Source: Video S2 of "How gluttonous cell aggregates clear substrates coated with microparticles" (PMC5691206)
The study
The authors place three-dimensional cell aggregates on adhesive glass decorated with inert microparticles, and test how particle type, size and surface density affect the behaviour of the aggregate and its cells. The cells are Ecad-GFP cells, a mouse sarcoma line (S180) stably expressing E-cadherin-GFP.

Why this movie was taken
It is the example for PsCarbo1000, carboxylated polystyrene particles 1 µm in diameter; other movies show silica and amine-coated polystyrene particles. The particles settled onto fibronectin-coated glass before the aggregate was added. Single panel: bright field (grey) merged with particle fluorescence (red). The red marks particles, not cells, and no green GFP channel is apparent in the frames. The dark mass near the centre is the aggregate. Inverted microscope, ×10 objective, one frame every 10 min, 91 frames; the printed clock runs from 00:00 to 15:00 (hours:minutes). Scale bar 200 µm. The particle surface density in this movie is not stated.

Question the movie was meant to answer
How do the aggregate, its cells and the surrounding particles change over time, if at all, and where?

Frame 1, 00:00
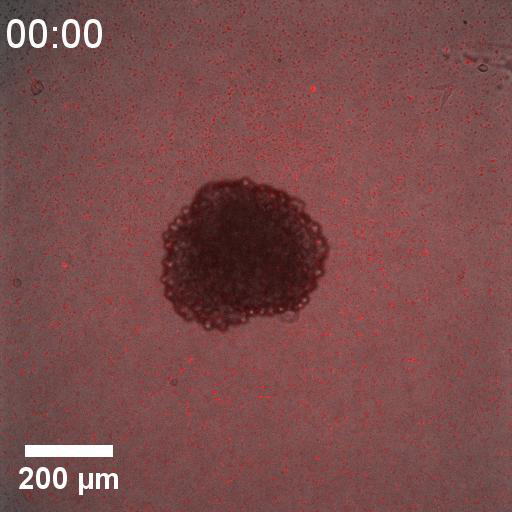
The aggregate is a living tissue droplet: S180 sarcoma cells, poorly cohesive on their own, hold together here because E-cadherin-GFP binds neighbour to neighbour and couples, through catenins, to their actin cortices. Fibronectin on the glass offers a competing attachment through integrins. In other work on such aggregates, spreading depends on the balance between these adhesions: when cell–substrate adhesion wins, peripheral cells flatten, protrude lamellipodia and crawl out as a thin film around the aggregate, or as single cells if cohesion is weak. The carboxylated beads add a third partner. Cells could push them, pull them off the glass or engulf them; migrating glioma cells do clear and ingest 1 µm carboxylated polystyrene beads from a coated surface (PMC1079802). Beads might also mask fibronectin. The experiment asks which of these happens and whether it alters spreading.

At 00:00 the aggregate has not visibly spread. It is compact, roughly 350 µm across, too thick to transmit much light at its core, and bordered by rounded, bulging cells with no flat film beyond them. One translucent, rounded bulge, some 40 µm wide, already protrudes from the lower margin, probably a large bleb or a loosely held, swollen cell. Bead signal is scattered over the surrounding substrate up to the aggregate's edge, with no cleared zone, so cells have not yet detectably rearranged it. A few isolated cells or debris lie far away.

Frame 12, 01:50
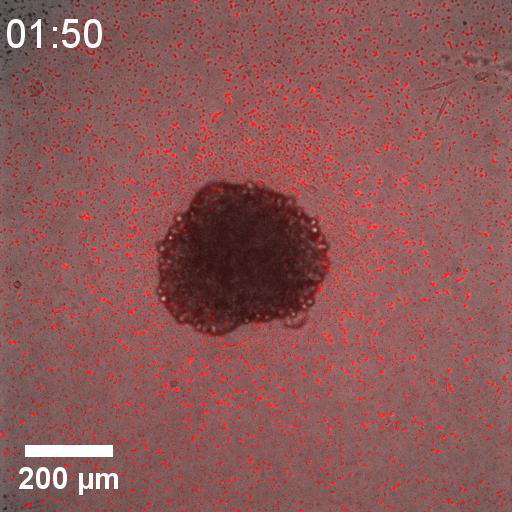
The aggregate is still in the slow attachment phase: it settles onto the fibronectin without yet wetting it. Its footprint widens by only about 10–15 µm over nearly two hours, and its core stays as opaque, so tissue has hardly flowed outward. Probably integrin contacts are forming beneath it while E-cadherin adhesion and cortical tension keep the rim rounded.

The first signs of new activity are local. From about 01:20–01:30 faint thin outlines appear just beyond the upper-right rim, and they lie slightly farther out by 01:50, as expected for early lamellipodia reaching the glass. The translucent bulge on the lower margin changes shape and shifts along the rim but does not steadily grow; it stays about 40 µm wide, so it is more likely a bleb or swollen, loosely held cell than the start of spreading.

Beads still reach the border almost everywhere, with no cleared halo, so cells have not detectably collected them. Bead signal becomes stronger and coarser across the whole field, even far from cells, which points to focus change or further bead settling or clustering rather than a response of the aggregate.

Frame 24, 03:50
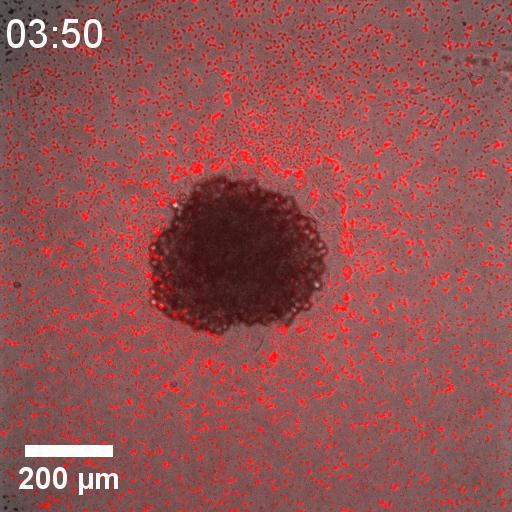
The aggregate has begun to wet the fibronectin. Cells flatten out from its base as a thin, transparent film, while the opaque body stays almost the same size. Beads mark the advance: from about 02:30–02:50 a bead-poor strip opens beyond the right and upper-right rim, then along the top and bottom, and by 03:50 it is tens of µm wide, crossed by faint lamella outlines. This supports reading the earlier upper-right outlines as lamellae; the lower bulge fades and may have flattened or retracted.

Dense bead clumps now line the strip's outer edge, and on the right they shift outward. Leading cells are therefore probably dislodging beads and gathering them at the front, by pushing, surface binding or uptake, which cannot be told apart at ×10. This local clearing, unlike the field-wide brightening, is a cell response.

On the left, beads still reach the rim, so spreading there lags. Bead signal also strengthens among left and lower-left rim cells, perhaps beads held on, inside or beneath them.

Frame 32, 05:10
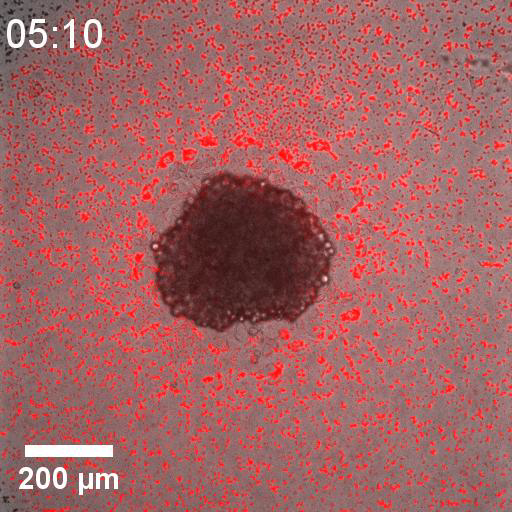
The wetting film now advances around most of the aggregate, led by cells loaded with beads. Along the upper side the front moves outward by roughly 40–50 µm in 80 min, about 0.5 µm/min, and leaves bead-poor glass crossed by faint cell outlines. The opaque body hardly changes size, so the film is still thin and probably fed from the base.

The line of clumps at the front resolves into separate, cell-sized patches that keep moving outward, some with a dimmer centre. That favours beads held on or inside individual leading cells, perhaps around a nucleus, over passive ploughing of a loose ridge. Whether they are internalised remains unresolved.

Below the aggregate, several rounded cells emerge into the cleared zone. The upper-left flank is cleared close to the body by about 04:30, while the left and lower left still lag. Bead signal among the left rim cells falls by more than half by 04:30 and is nearly gone by 05:00, so it was not lasting retention there; those beads may have been carried out with emerging cells, or obscured as the body shifted some 10 µm rightward over the same interval.

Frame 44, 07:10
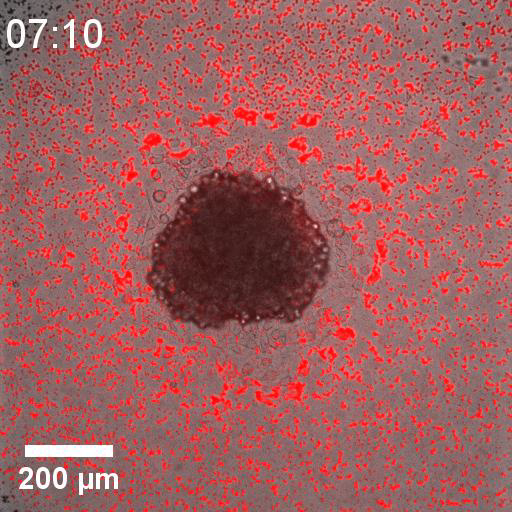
The aggregate now wets the substrate on nearly all sides: cells keep feeding a thin film that carries its bead-laden front outward without visibly shrinking the opaque body. A film one cell thick would take only a few percent of the body's volume. Along the upper edge and right, the front advances about 50 µm in two hours, close to the earlier pace, so the bead load has not visibly slowed it. It now lies roughly 100–150 µm beyond the body there and below.

The moving patches grow larger and denser and some lose their dimmer centres, as expected if leading cells collect beads as they reach them. Followers cross stripped glass, though some beads remain, notably above the body, so clearing is incomplete. Distant beads barely change, which ties collection to cell contact.

The left flank has begun clearing too; the lower left still lags. By 07:10 several rounded cells stand out at the upper left and right, perhaps weakly attached, dividing or blebbing.

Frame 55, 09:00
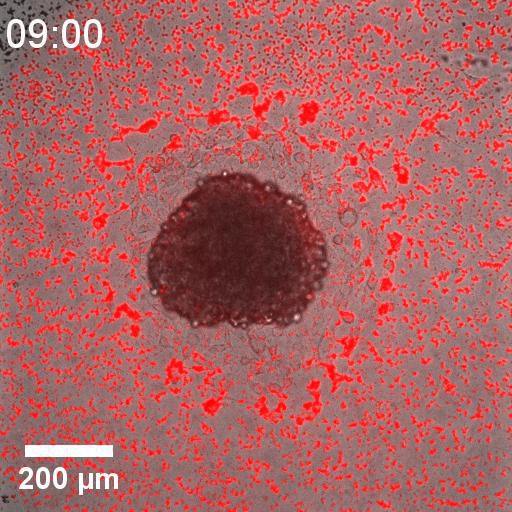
Leading cells keep pulling the wetting film outward and stripping beads, now including at the lower left, so the earlier lag there has ended. Dense patches and a bead-poor strip appear on that side. One patch above the body advances steadily by about 60 µm in 110 min, still about 0.5 µm/min despite its load. Neighbours move less, so the front becomes uneven, roughly 100–190 µm beyond the body.

At the upper left, a broad bead-free area opens between bead-rich borders from about 07:50. The borders are cell-sized loads that stretch into tapering spindles, so they are probably whole leading cells, packed with beads, that have stripped the glass between them; a thin lamella may also cover that glass. Other migrating cells are known to ingest such beads (PMC1079802), but engulfment is still unproven here.

Follower cells spread into the cleared zone, and remnant beads above the body thin out or move outward with them, so clearing may not be solely the leaders' work. Most upper-left rounded cells are no longer distinct, probably flattened into the film; a large round cell persists at the right. The body has not measurably shrunk.

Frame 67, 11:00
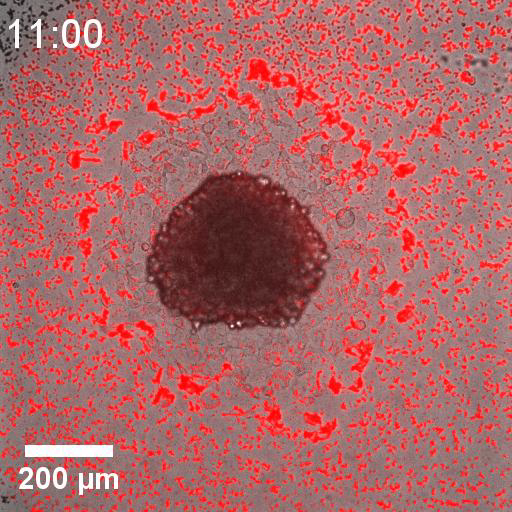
The film keeps spreading at an almost undiminished pace while followers fill in behind the leaders, so it now looks like a cellular sheet rather than scattered outlines. Above the body, polygonal, closely packed cell outlines occupy much of the stripped glass, probably held together by E-cadherin. The foremost bead-laden patch there advances about 50 µm in two hours (0.4 µm/min); patches to the left and right move roughly 20–60 µm. The front lies about 140–230 µm out.

At the upper left, loads merge into a nearly continuous arc by about 10:20, which moves outward and by 11:00 breaks into separate patches. The arc is built of thick, cell-sized segments joined by thin tapers, so probably neighbouring bead-filled leaders stretched out end to end along the front, then shortened and separated with their own loads. Small bead groups remain among followers, so collection stays incomplete.

The large round cell at the right, about 40 µm across, hardly moves as the sheet spreads around it. It has been distinct for more than three hours and is about twice as wide as other rounded cells nearby, which argues against ordinary mitotic rounding; swelling or a large bleb is likelier. The opaque body has not shrunk.

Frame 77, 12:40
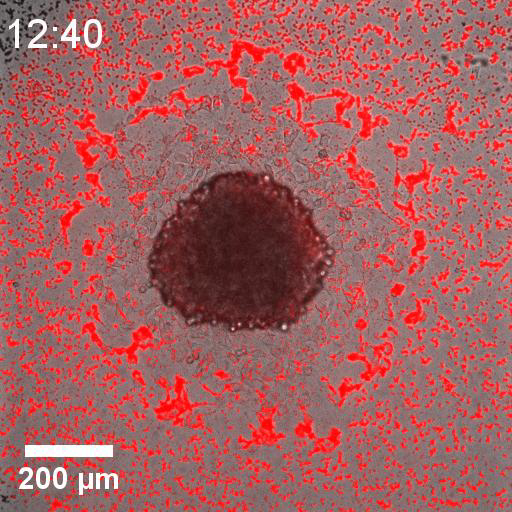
The sheet keeps spreading, but its leaders now move less in step, so the front looks branched and uneven. Above the body, the foremost bead-laden cells advance about 40–45 µm in 100 min, still roughly 0.4 µm/min, while patches on the right and below move from almost nothing to about 30 µm. The front lies some 170–280 µm out.

At the upper left, compact patches with dim centres, probably single leaders, pull ahead of the older bead arc. The arc lags and stretches along the margin of cells behind them. Lower on that flank, one loaded patch drifts back and sideways to join its neighbour, briefly linked by bead-filled strands. Leaders probably tug on one another through remaining cell–cell contacts. The strands could be stretched cell processes full of engulfed beads or beads held on the surface; their shape does not decide between these.

The large round cell at the right collapses from about 40 µm to 25 µm or less between 11:30 and 12:00 and remains as a small, dense round cell in the same place, so it probably lost a large bleb or swollen compartment, perhaps dying. Just below it, a rounded follower becomes a touching pair at 12:40, possibly a division. The opaque body has not shrunk, with small bead groups among the followers.

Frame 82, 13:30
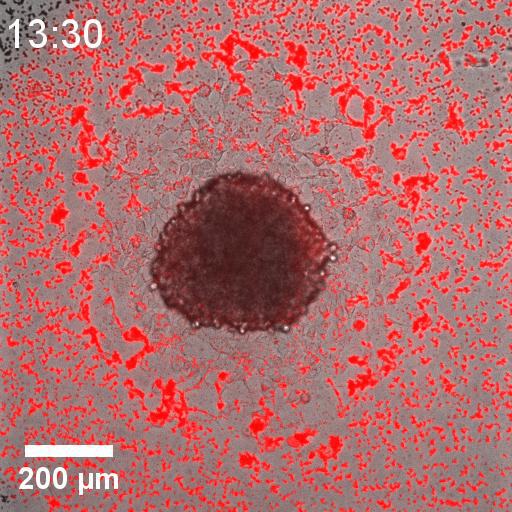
Leaders keep pulling the sheet outward, but the bead-laden margin is breaking into separate loads. Above the body, the foremost patch advances about 15–20 µm in 50 min, still near 0.4 µm/min. A left-flank leader moves 25–30 µm as its elongated, tailed load gathers into a compact patch, as expected if a bead-filled cell retracts a long process.

Below the body, one branched patch separates into several, and the outermost moves farther from the body. These neighbours are probably losing contact and taking their own shares of beads. On the upper-right front, the thin strands linking two patches are lost between 12:40 and 13:30, while loads there close into a ring around a clear oval some 35 by 50 µm. Its sides are thick, tapering, cell-sized loads, so it is probably a gap enclosed by several loaded cells touching end to end. Strands that deform and part like this fit stretching cell processes; they do not show whether the beads are inside the cells or on them.

Within the follower sheet, small bead groups rearrange without obvious net clearing, and below the body one follower rounds up at about 13:20, perhaps entering mitosis. The opaque body has not shrunk.

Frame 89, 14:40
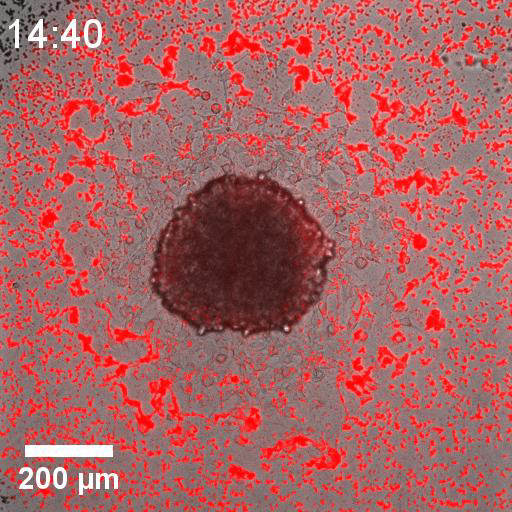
The sheet still expands, now with followers dividing inside it, while individual leaders move or stall independently as they rearrange their bead loads. Rounded followers turn into touching pairs below the body at 14:00, to the right at 14:30 and at the upper left by 14:40, each after a single round cell had been visible for 20 min or more, as expected for mitosis and cytokinesis. The pairs below and at the upper left carry bead signal, so taking up or holding beads does not block division; in other work bead-fed glioma cells also kept proliferating (PMC1079802).

Above the body, bead-laden cells advance about 15–25 µm in 70 min (0.2–0.35 µm/min), slower than before. Outer patches on the left, lower right and below move 20–35 µm, while others on the right and below hardly advance. The front lies roughly 200–320 µm out.

The closed ring at the upper right opens at its outer side by about 13:40, and by 14:30 its loads have parted. A new open arc forms at the upper left. At the lower left, loads stretch into a curved chain around a clear area, while below, separate patches join into an arc. Probably bead-filled cells stretch and pull on one another as they migrate; beads on their surfaces remain possible.

The opaque body has not measurably shrunk.

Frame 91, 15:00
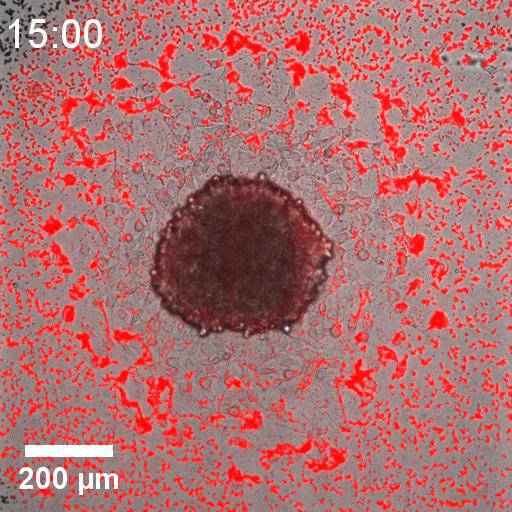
Followers go on dividing while the leaders redistribute their bead loads. Above and to the left of the body, a rounded, bead-carrying follower at 14:40 becomes two touching round cells by 14:50 and stays a doublet at 15:00, probably cytokinesis. A beadless-looking round cell below the body also splits into a pair at 14:50. Bead signal travels with the first cell through rounding and appears over the new pair, unequally at first. That fits engulfed beads, which in other dividing phagocytes are shared out by chance (PMC2535564), though tightly bound surface beads would do the same. Division may help fill the sheet, but it cannot explain the initial outflow.

The front makes little net advance in 20 min. A left-flank load shifts about 20 µm, mostly sideways, while the lower-right one creeps outward under 10 µm. The lower-left bead chain breaks, the arc below separates from its right-hand load, and scattered beads above the body gather into a compact group. Changes this quick probably reflect loaded cells shortening, stretching and letting go of one another.

After 15 h, a bead-stripped sheet surrounds a body that has not shrunk, with its loaded leaders still at the margin and distant beads largely undisturbed.

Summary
The aggregate behaves as a cohesive living droplet: E-cadherin probably holds its S180 cells together, while attachment to fibronectin, probably through integrins, draws the edge outward. For about two hours it mostly settled, with only faint outlines beyond the rim from 01:20–01:30. From about 02:30–03:50, cells flowed from its base as a thin film, first at the right and upper right, then above and below. The left lagged until about 07:10 and the lower left until 09:00.

Leading cells collected beads on contact and carried them outward as dense, cell-sized loads, at roughly 0.4–0.5 µm/min above the body. Followers spread over largely stripped glass and formed a packed sheet by 11:00. After about 12:40 the leaders moved less in step, joining, stretching and separating, and the front above the body slowed to 0.2–0.35 µm/min. From 14:00 several followers divided within the sheet. By 15:00 the front lay about 200–320 µm out, around a body whose outline had not shrunk but widened slightly, from about 355 to 380 µm.

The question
The movie answers it partly. It clearly shows where and when change occurs: a compact aggregate among undisturbed beads (00:00), early clearing with loaded leaders (05:10), clearing on all sides (09:00), and a broad sheet behind a broken, bead-rich margin (13:30, 15:00). Clearing follows the cells while beads beyond the front stay largely in place, so contact with cells drives it. Coarser bead signal across the whole field is not a cell response. In companion movies of the study, silica and 200 nm amine-coated particles also end up in a loaded rim around stripped glass, so collection is not peculiar to these beads.

The movie cannot prove whether beads are engulfed or held on the surface, whether E-cadherin contacts persist, or how bead chemistry, size or density sets the pace, because it has no bead-free control and no matched densities.

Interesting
1. The loads are filled, cell-sized shapes, some with a dim centre, that taper, stretch into arcs and rings (upper right, closed at 13:30, open by 13:40) and shorten again as whole cells do. Beads also stay with a follower through division. Uptake is therefore moderately likely, and migrating glioma cells are known to ingest 1 µm carboxylated polystyrene beads while clearing their path (PMC1079802). Surface binding is not excluded. Confocal imaging with a membrane dye and a quencher of external bead fluorescence would test it, as would blocking phagocytosis or macropinocytosis.

2. At least five rounded followers become doublets between 14:00 and 14:50, some carrying beads, with a possible earlier case at 12:40. I am fairly confident that these are divisions, so bead loading does not stop the cell cycle, but their contribution to spreading is unknown. A nuclear marker and a proliferation inhibitor would measure it. The unshrunken body does not by itself require division, since a one-cell-thick sheet needs only about a tenth of its volume.

3. Leaders advance steadily while loaded, then fall out of step and slow above the body. Bead burden, weakening contacts or reduced supply from the body could explain this. Confidence in any cause is low. Tracking leader speed against load, with bead-free controls and E-cadherin-GFP imaging, would separate them.

